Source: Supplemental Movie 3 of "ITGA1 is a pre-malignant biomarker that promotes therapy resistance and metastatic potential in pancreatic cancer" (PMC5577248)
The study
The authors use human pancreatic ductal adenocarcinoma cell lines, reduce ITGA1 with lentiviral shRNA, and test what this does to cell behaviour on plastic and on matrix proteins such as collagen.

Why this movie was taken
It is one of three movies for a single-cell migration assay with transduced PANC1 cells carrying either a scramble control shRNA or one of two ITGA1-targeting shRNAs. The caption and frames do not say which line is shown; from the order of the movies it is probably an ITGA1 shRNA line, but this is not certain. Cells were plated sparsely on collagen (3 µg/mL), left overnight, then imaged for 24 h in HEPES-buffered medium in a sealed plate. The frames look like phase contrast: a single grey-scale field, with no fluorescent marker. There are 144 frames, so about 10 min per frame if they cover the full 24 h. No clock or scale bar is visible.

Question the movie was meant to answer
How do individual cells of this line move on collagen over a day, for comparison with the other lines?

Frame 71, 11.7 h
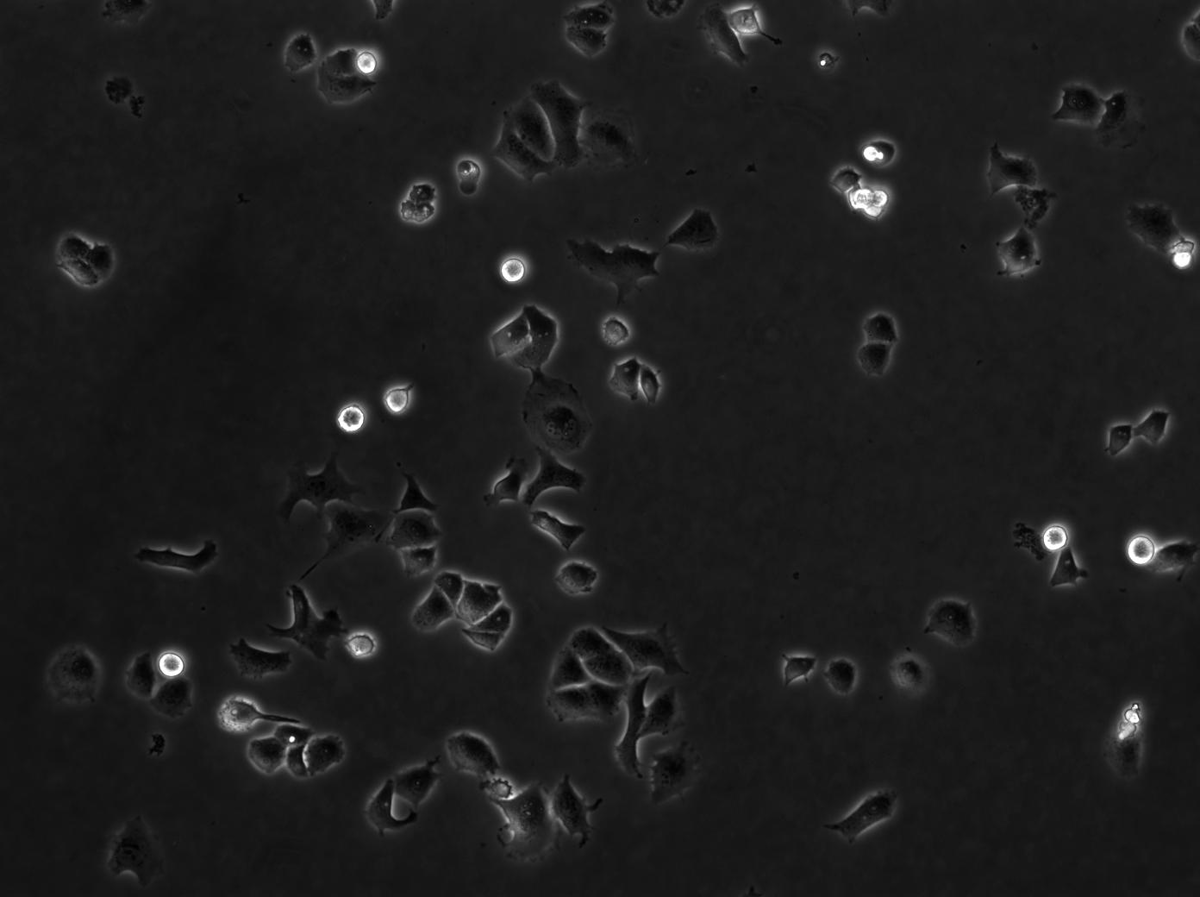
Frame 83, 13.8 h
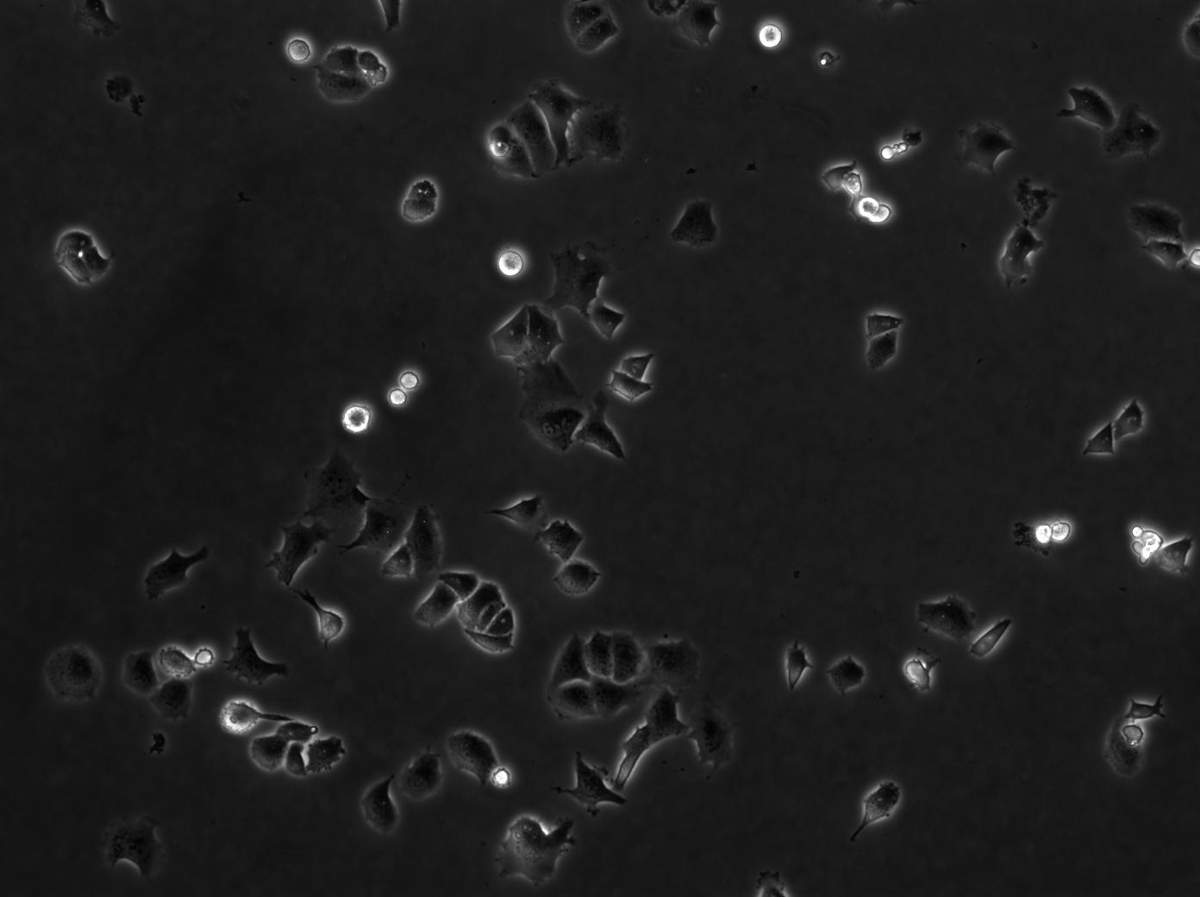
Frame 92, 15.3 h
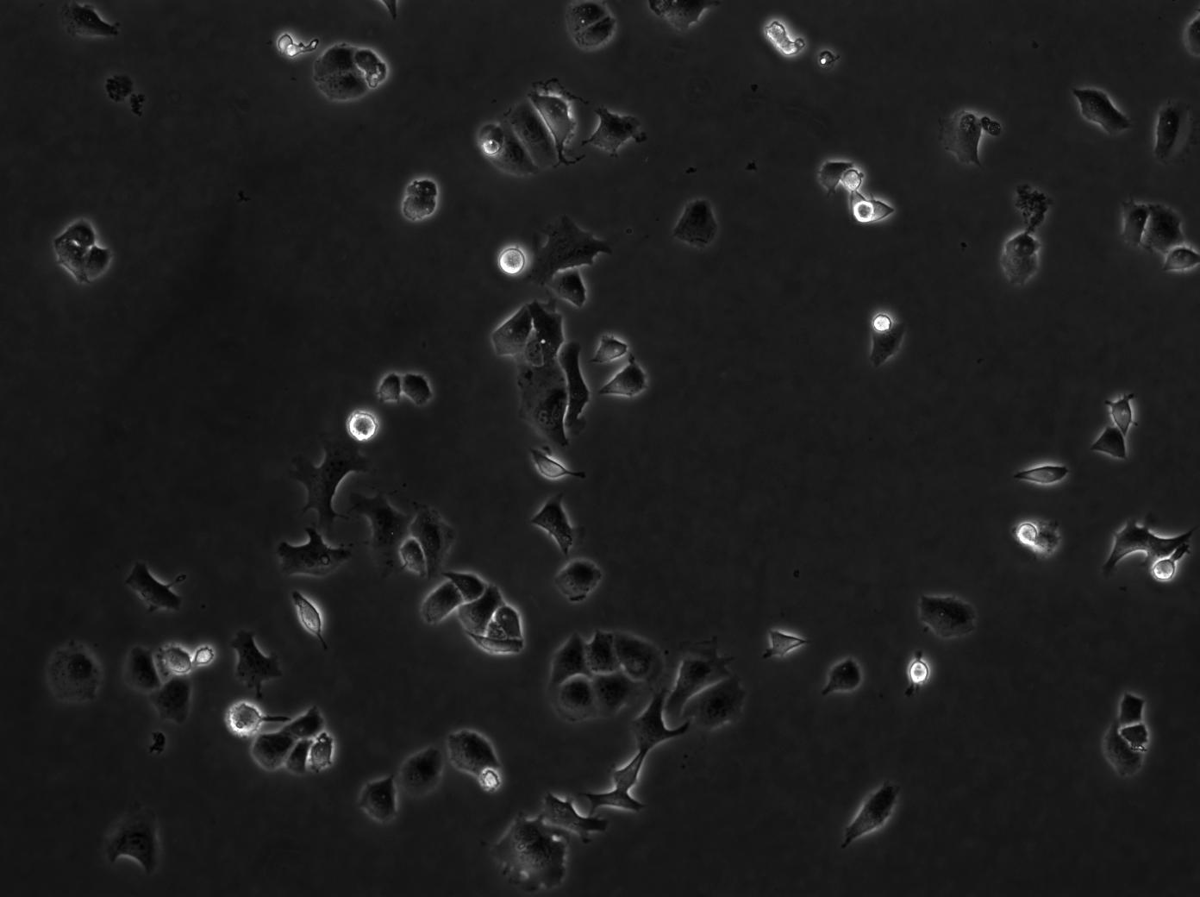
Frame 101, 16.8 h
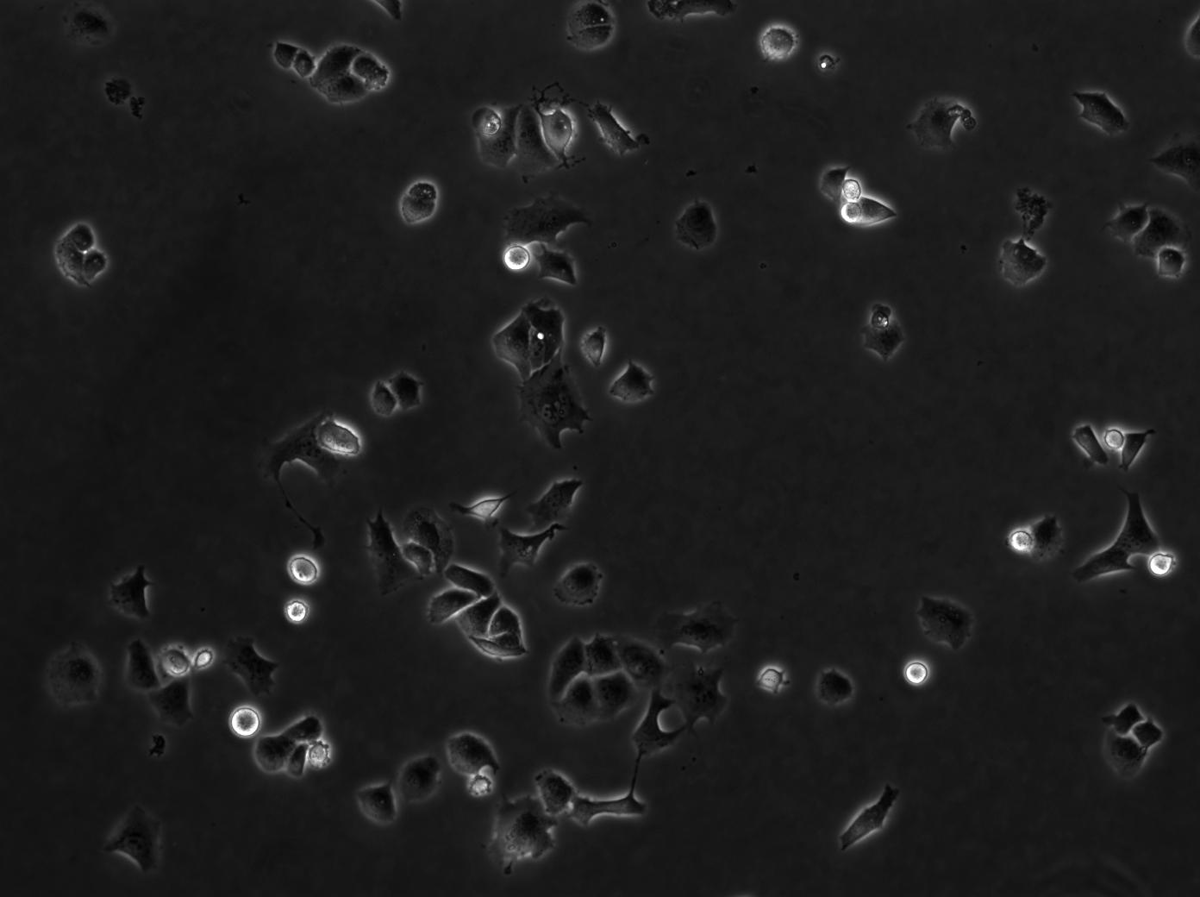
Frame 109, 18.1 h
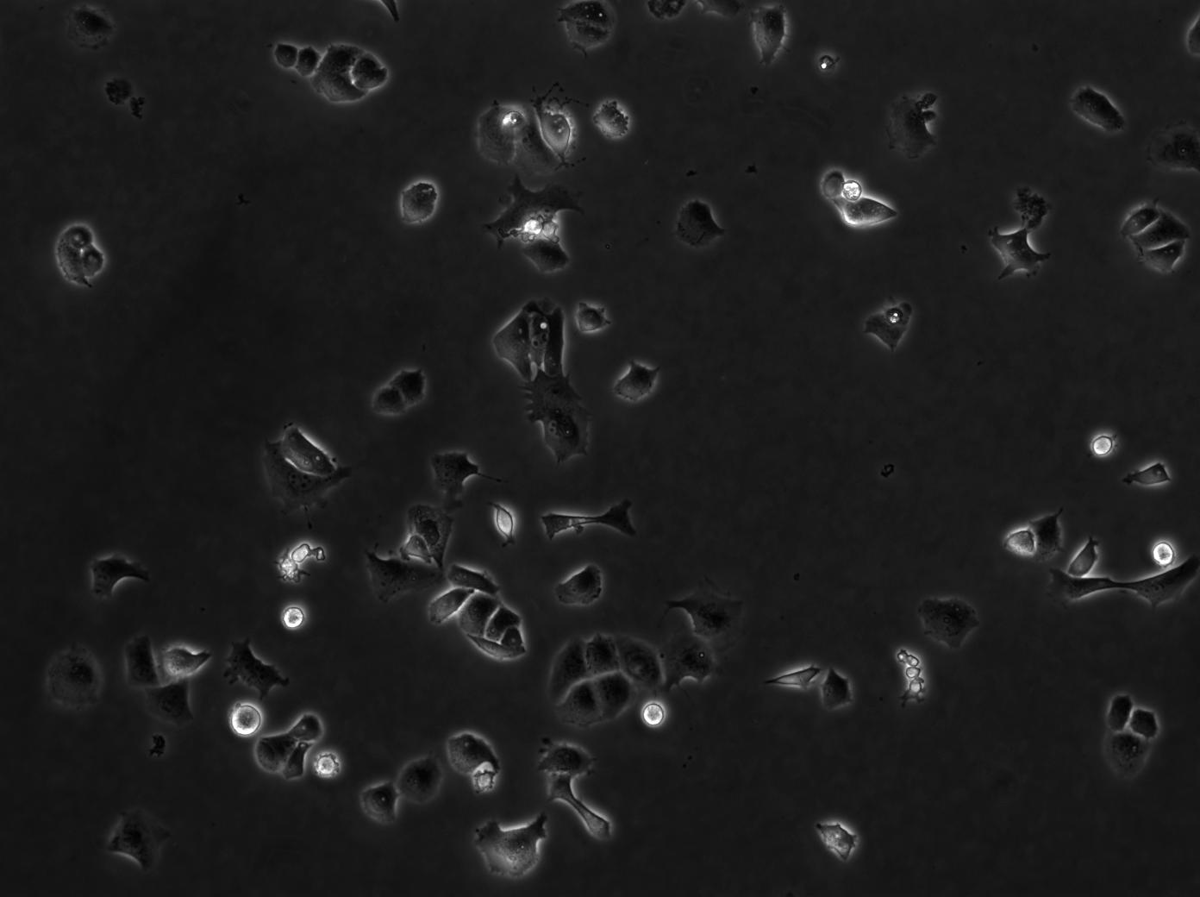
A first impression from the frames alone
Long-rounded cells may respread when a spread neighbour touches them (contact rescue). Seen: a small blebby cell, rounded since about 3.4 h, is touched by a branched crawler at 11.7-12.3 h, extends a process by 12.9 h and is a free spindle by 14.3 h. The former static spindle, a ball since 9.6 h, is reached by the star-shaped cell at 15.3-15.6 h and flattens against or over it from about 16.1 h. A cell that rounded by 18.0 h flattens into the adjoining sheet by 19.5-19.8 h. Less clearly, the scalloped disc broadens after crawlers touch it around 10 h. Inference: the neighbour may supply cadherin contact, a softer or richer surface, or secreted matrix that a poorly collagen-gripping cell cannot make for itself. If so, cell-cell contact could partly compensate for weak collagen adhesion. Against it: the central ball touched by a crawler at 19.1-19.5 h did not respread but cleaved, and the 13 h ball lay near flat cells without respreading.

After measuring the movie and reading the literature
Few round cells flatten when touched, cause untested
Of four rounded pancreatic cancer cells said to be rescued by a touching neighbour, one clearly flattened after being touched in interphase, two look like cells leaving mitosis, one was changing before contact, and other round cells flattened untouched.

The tests that would decide this were not available or not done: blinded scoring, randomised contact times, a DNA marker and cadherin blocking. The one rate comparison I ran was not significant.

Four rounded cells were proposed to respread because a spread neighbour touched them. One of four shows that order in a cell not evidently in mitosis. The small blebby cell stays round for hours until a crawler touches it at f71-72, puts out a process at f75-77 and is a spindle from about f82 to f92. It was already angular, and briefly dimmer, just before contact. It rounds again at f94 and later splits, so that second rounding may be mitosis.

Two of four look like mitotic exit. The former spindle is a ball for about 6.5 h with a dense granular centre, then one flat cell with two or three ring bodies. Its flattening does coincide with the crawler's arrival, so contact may have mattered. The cell by the lower sheet, already tethered there, rounds, becomes two-lobed and flattens. The fourth, the disc, was dimming before contact, although it paused and then dimmed faster afterwards.

I tracked 130 bright round objects in three movies. Two more candidates emerged. A Movie 2 ball, isolated for about 13 h, flattened within about 10-70 min of a lamella's arrival; contact there was judged by eye and the automated gap disagreed. A ball in the main movie spread at f14, one frame before it was visibly joined to its neighbour, so its order is unresolved. In Movie 1 I picked out none.

Against a trigger, five cells spread untouched, across all three movies, and three touched cells stayed round for 31-46 detected frames. Rates were 5 in 63.5 untouched hours and 8 in 41.3 touched hours: ratio 2.5, p=0.15, or 1.8 and 1.5 under other codings. Coding was unblinded.

I therefore favour mitotic exit for two cells and ordinary round/spread switching for much of the rest, with a touch trigger in a few interphase cells at about 30%. Pulling, cadherin, footprint and compensation for ITGA1 loss are all untested; the movies do not name their lines. The paper's Figs 2 and 3, Methods and supplement text do not report this. Contact relieving rounding on soft gels is known (PMC2711623), as is mitotic cells holding their neighbours (PMC10104879).

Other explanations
1. Spontaneous round/spread switching that coincides with encounters. For: 5 untouched respreads across 3 movies, non-significant rates, case 1 already angular before contact. Against: Movie 2 ball flattens within about 10-70 min of the lamella's arrival after some 13 h round. About 50% for the 3 interphase candidates.

2. Mitotic exit. For: cases 2 and 3. Against: case 2 dims exactly as the crawler arrives; no plate or cleavage in case 1 or the Movie 2 ball at that time. 75-85% for cases 2 and 3.

3. Mechanical pulling by the crawler, as the mechanism if a trigger is real. For: case 1's process lies along the withdrawing tether; the main f14 cell is triangular while joined and rounds at f17-18 after release. Against: case 1 stays a spindle for about 1 h or more after release. Untested; about 30%.

4. Footprint or deposited matrix. For: a fragment remains beside case 1; lamella edge at the Movie 2 ball. Against: no matrix label. Untested; about 15%.

5. Drift, focus or display artefact: changes are local to single cells. Under 3%.

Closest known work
PMC2711623 (passages read), nearest: cells on soft linear gels keep their round, stiffness-set shape unless very close to or in molecular contact with others. Same: contact can relieve rounding. Differs: stiffness-based, hMSCs and fibroblasts. Left as new: only a possible single-cell touch-then-spread sequence in PANC1 on collagen, clearly ordered in 1 cell.

PMC10104879 (passages read): mitotic cells weaken ECM adhesion, cannot spread, and strengthen adhesion to neighbours. Same: fits case 3. Differs: not interphase respreading.

Abstracts only, not opened: PMC7614879 (Ras alters mitotic rounding and respreading); PMC10165398 (partial adhesion loss rounds interphase cells); PMC7098889 (mitotic slippage, bears on case 2); PMC5933002 (cell density overrides stiffness effect on hMSC shape).

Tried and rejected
Automated contact gap from dark-cell masks: misses thin lamellae (24 px at f79 for the Movie 2 ball, where a lamella is visible) and is unstable in case 1 (about 10 px at f65 when no touch is seen, 26 px at f74 during contact). It failed its validation, so contact was scored by eye; the 31-46-frame touched durations still depend on it. Thresholded bright area merges halos, so brightness was used. Rate test: counts set by eye, whole tracks assigned to one contact state, three codings, none significant. Randomised contact times not run: too few events. Scramble versus shRNA: lines not named. Correction to my first report: it treated case 1's second rounding as the rescue wearing off, gave the f14 ball as clearly ordered, and said most bright balls are mitotic without a count.

